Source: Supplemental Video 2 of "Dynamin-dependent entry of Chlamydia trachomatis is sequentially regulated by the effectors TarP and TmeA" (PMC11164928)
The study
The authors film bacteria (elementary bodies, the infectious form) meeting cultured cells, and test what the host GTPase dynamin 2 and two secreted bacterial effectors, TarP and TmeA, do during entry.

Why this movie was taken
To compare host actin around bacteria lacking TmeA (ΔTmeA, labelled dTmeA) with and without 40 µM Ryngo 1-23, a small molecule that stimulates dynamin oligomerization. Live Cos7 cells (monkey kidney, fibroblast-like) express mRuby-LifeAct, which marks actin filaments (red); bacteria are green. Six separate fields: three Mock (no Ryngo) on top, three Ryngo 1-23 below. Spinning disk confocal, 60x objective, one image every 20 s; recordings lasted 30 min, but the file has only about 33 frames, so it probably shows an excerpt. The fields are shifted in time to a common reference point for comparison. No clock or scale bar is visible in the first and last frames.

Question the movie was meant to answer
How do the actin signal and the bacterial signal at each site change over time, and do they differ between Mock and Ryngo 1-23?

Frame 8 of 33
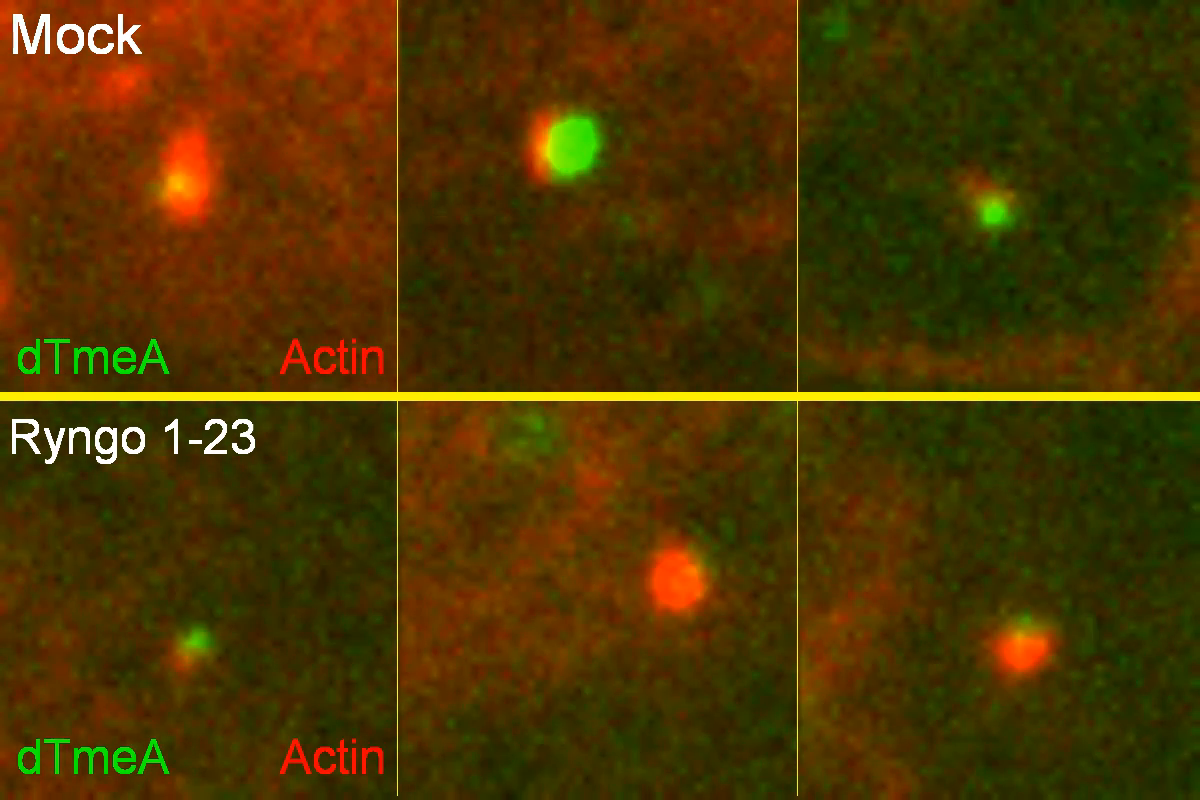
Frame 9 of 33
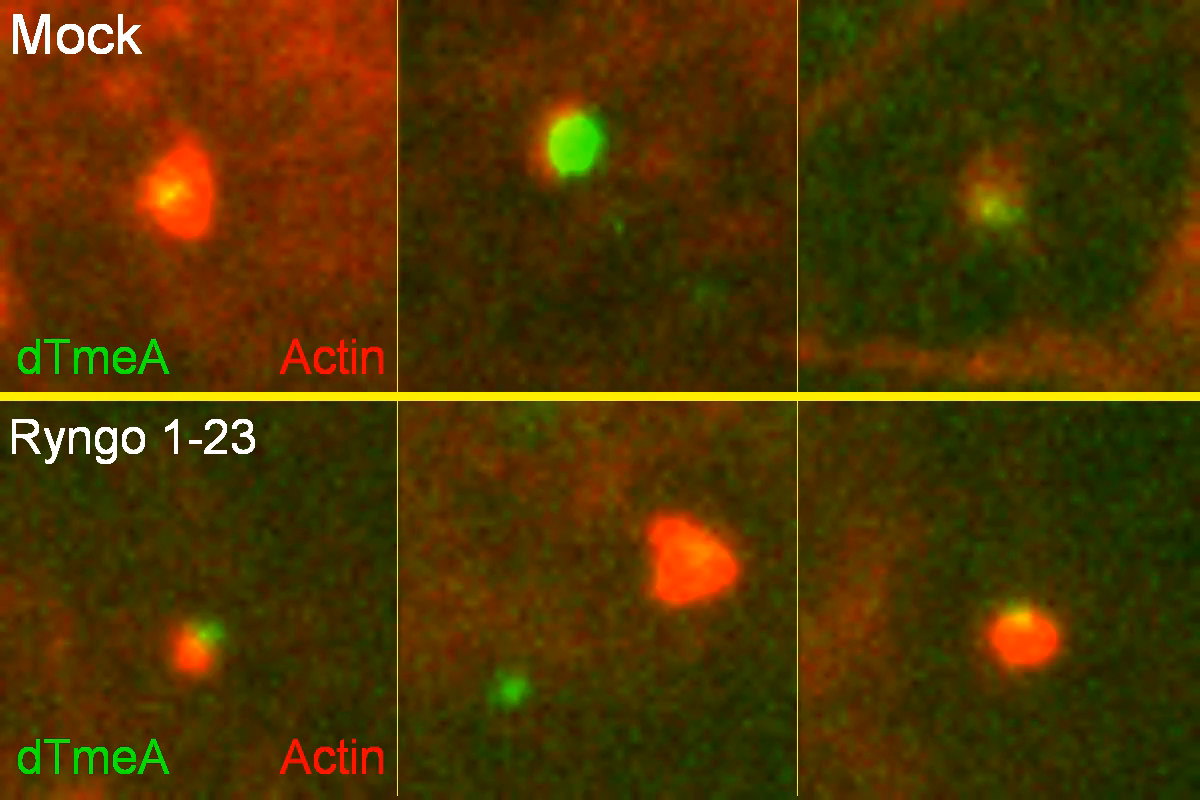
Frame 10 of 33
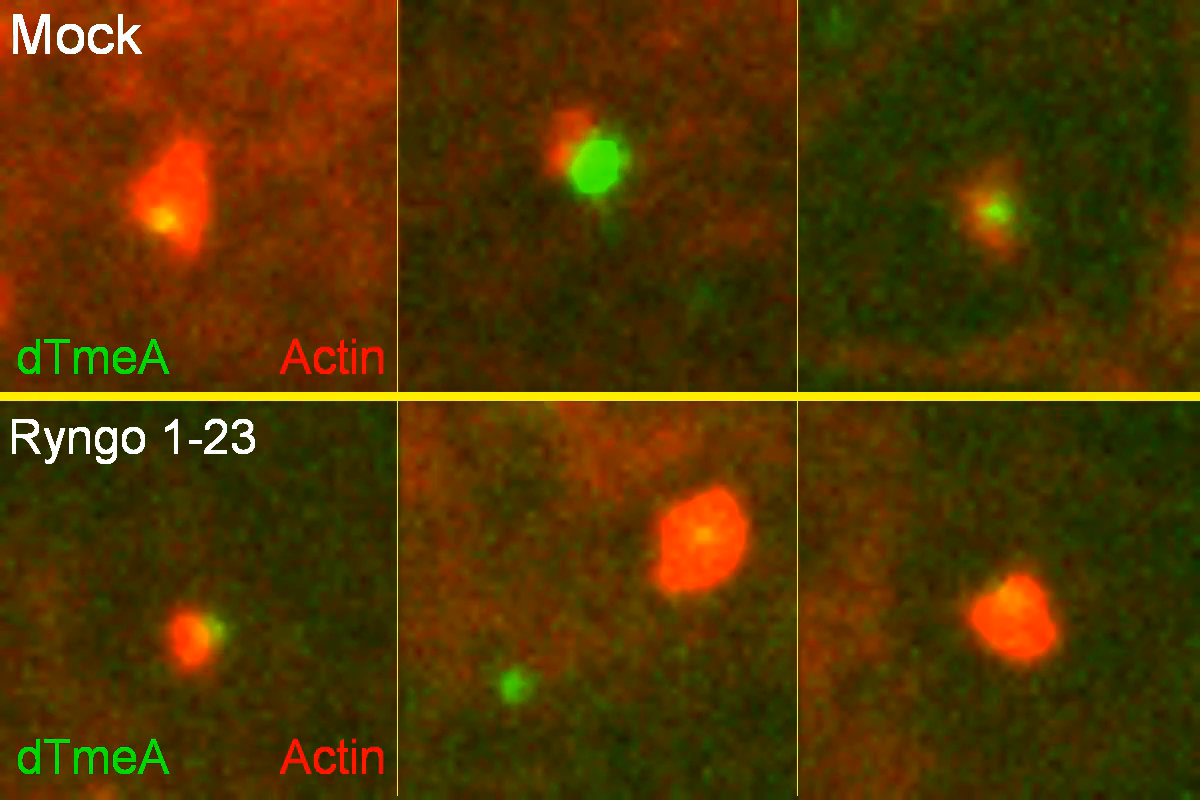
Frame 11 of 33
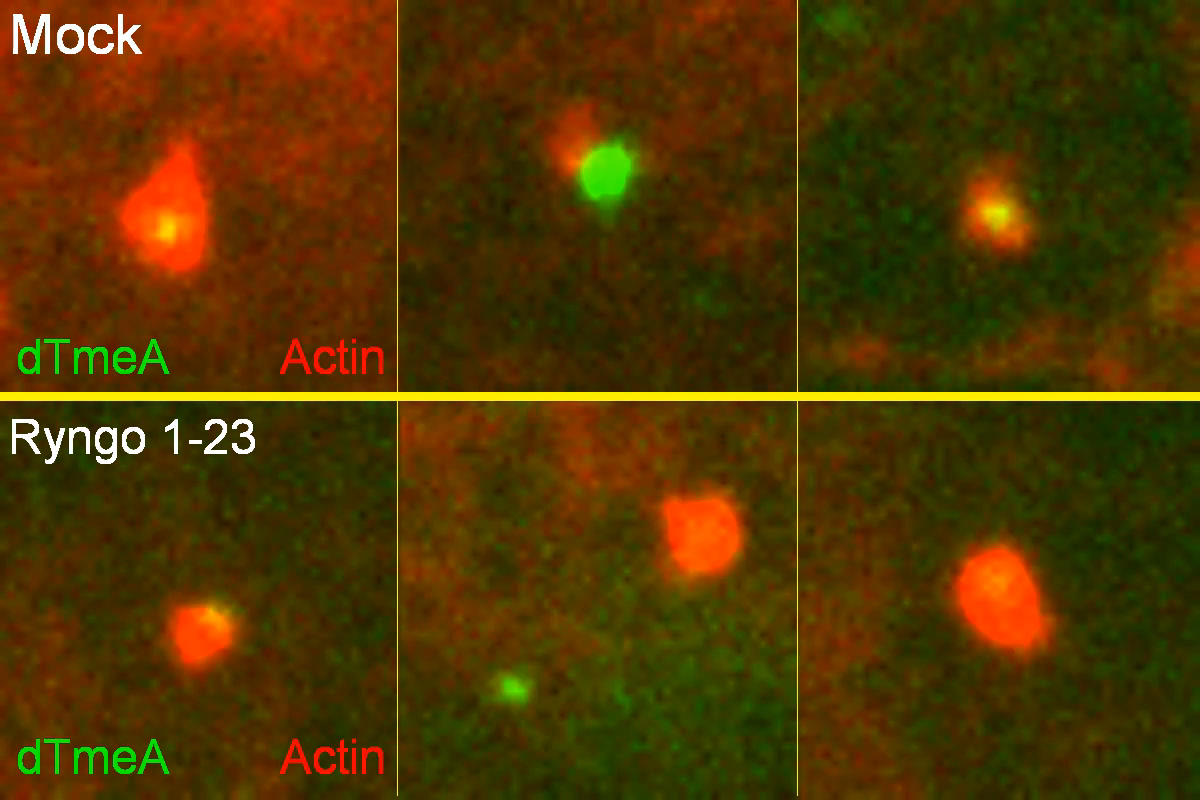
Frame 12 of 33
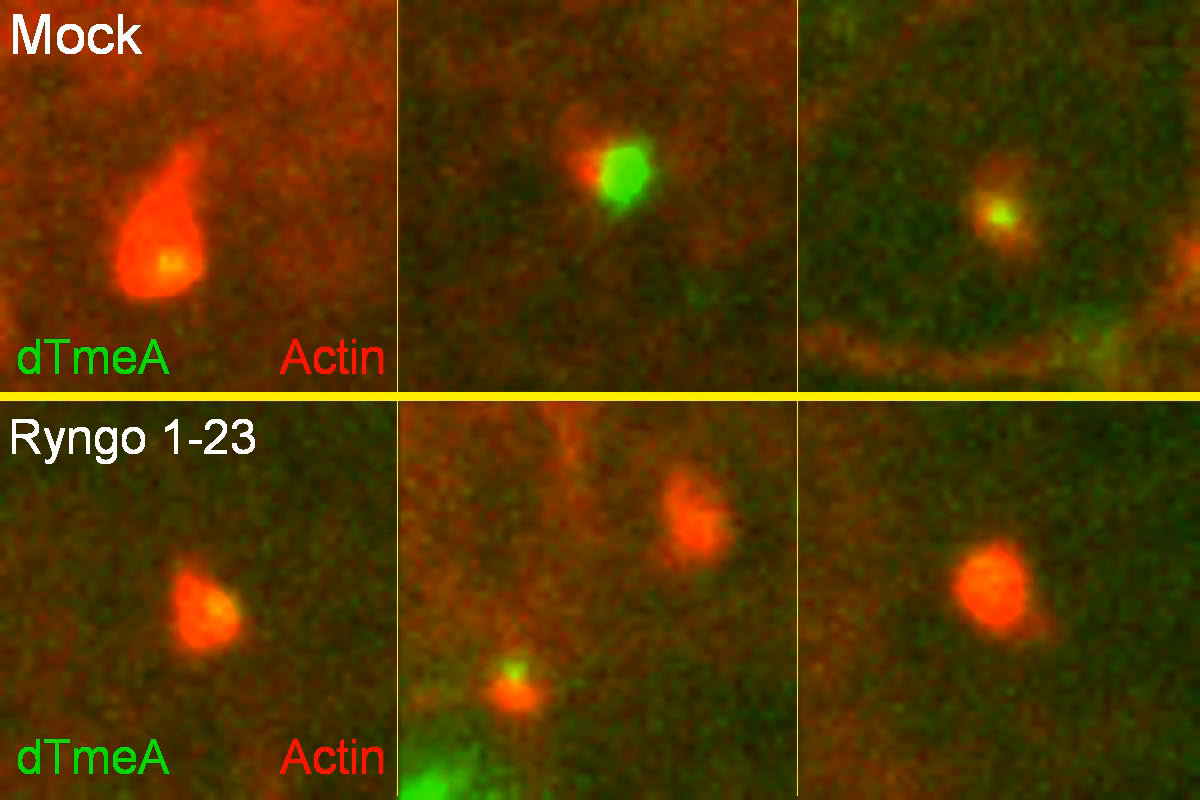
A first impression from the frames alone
Bacteria shift away from the side where host actin first assembles, then stop as the patch matures or clears. Seen: at five sites LifeAct first appears on one side of the bacterium, not as a ring. Over the next 60-160 s the bacterium shifts roughly toward its actin-free side, by about one to three spot widths judged by eye. The first Mock and first Ryngo bacteria then hold their places as faint traces once actin clears. The actin side and the travel direction differ between Mock fields, so a fixed channel offset is unlikely. In the second Ryngo field the older site moves while the younger bacterium stays put, and the younger one moves later, which argues against stage drift. The third Mock bacterium, with the weakest actin, barely moves and keeps its signal longest. Inference: a one-sided network may push the bacterium along the membrane before or during engulfment, or actin may form at the trailing side of a bacterium already carried by cortical flow. The first Mock bacterium drifted the same way before its patch, which supports the second reading.

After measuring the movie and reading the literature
Mutant Chlamydia shift away from one-sided actin
In this movie, host actin first appeared on one side of all 7 tracked Chlamydia lacking TmeA, and the bacteria then moved into the actin-free half (7 of 7, though one moved only slightly and one mostly sideways); at least 3 of the 6 that clearly moved came to rest afterwards, and whether actin pushes them or only trails behind was not tested.

What cannot be settled comes first: these files cannot test whether actin pushes the bacterium. There is no inhibitor, no depth, and only one image every 20 s. The one timing test available, on two long wild-type tracks, favoured actin trailing behind movement.

What is seen is narrower. At all seven tracked dTmeA sites in this movie, LifeAct first appeared to one side of the bacterium. Measured from the next frame, so that centroid error could not create the result, 7 of 7 moved into the opposite half-plane and 6 of 7 lay within 60 degrees of it (mean cosine 0.75, p=0.0015). The p value is optimistic: two sites share a field and all four Ryngo sites point the same way. Three of the six clear movers then stopped. Two more probably did, with signal too weak to be sure. The second Mock clump kept moving. The third Mock bacterium hardly moved, and its actin was centred at peak.

The pattern repeats only partly. In Video 3, wild-type onset steps point away from actin in 5 of 5, but later motion does so in only 3 of 5 (p=0.25). In both long Ryngo tracks the cap changed sides and the bacterium reversed. In Video 7, net shifts agree in 6 of 6 chosen dTmeA events, but noise-independent later motion agrees in 4 of 6; dTarP gives 3 of 7 and wild type 3 of 4. These small, hand-picked sets do not support a TarP conclusion.

Drift is unlikely but not excluded panel by panel. Actin sides differ among fields and an untouched neighbour moved differently from an entering bacterium, but background registration failed.

Pushing and trailing are therefore almost equally likely. For pushing: side predicts direction, and speed rises about fourfold at onset. For trailing: the lag result and earlier drift at some sites, although pre-onset drift does not reliably predict actin side (7 of 12, p=0.11).

The source paper's kymographs show the slanted tracks, but the passages searched do not discuss them. Figs S2F and S3G, which show dTmeA entry, were not viewed. The nearest other opened paper describes secretion machinery on one pole of the bacterium, a possible source of asymmetry. What remains new is a modest count linking first actin side to travel direction in dTmeA entry.

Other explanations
1. Actin forms or persists at the rear of a bacterium already carried by cortical flow or membrane pulling: about 40%. For: the lag result (2/2 tracks); M1, R2-old and WT M2 drifted the same way before onset. Against: pre-onset drift does not reliably predict actin side (7/12 sites, mean cos 0.25, p=0.11) and was mostly slower. No flow measurement was possible.
2. Asymmetric cup or ruffle dragging or folding over the EB, or z-motion seen in one plane: about 13%. For: green signal falls during the shift, no 3D data. Against: tens of px in-plane travel ending in a stationary spot in 3 of 6 movers.
3. Drift, channel offset or sequential channel capture: about 5%. Against: actin sides differ between fields; R1 has a 21 px offset while moving about 6 px in the next frame; R2-young shifts about 6 px or less in f9-10 while R2-old rises 16 px; in WT Mock 3 an untouched neighbour moves down-left while the entering EB moves up (one fiducial). For: all four Ryngo sites in Video 2 move up, and background registration was too weak to exclude drift panel by panel (most correlations 0.2-0.5).

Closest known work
Nearest opened: PMC11164928 (source): same events, slanted kymographs; no comparison of actin side with direction found. What is left as new is that comparison in dTmeA events.
PMC4670903 (opened by keyword): cryo-ET review; T3SS on one hemisphere of the EB, entry by cups, filopodia and ruffles. A possible basis for one-sided actin; no EB motion in the passages read.
PMC12203932 (opened by keyword): TarP/TmeA review; nothing on EB motion found.
Not opened, titles and openings only: PMC4336559 (primary cryo-ET, polarised EBs); PMC3891563 (baculovirus actin comets; same physical kind, different stage and organism); PMC2518865 (HPV carried along actin-rich protrusions; supports rival 1); PMC7845632 and PMC7526919 (TmeA, N-WASP, Arp2/3).

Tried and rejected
Background drift registration: first run crashed, second gave low, inconsistent correlations; unusable. Pooled lag analysis crashed, so lags exist for 2 WT tracks only and none for dTmeA. Pooled lag-zero step cosine 0.48 (81 steps) set aside because steps in a track are not independent; M3 and WT M3 were weak there (-0.27 and 0.27, 2 steps each). Video 7 tracking failed once and was rerun. Dropped from my first version: a general stop when actin clears, a role for TarP, and Ryngo as the cause of WT reversal; counts do not carry them. Six literature searches, open PMC only.

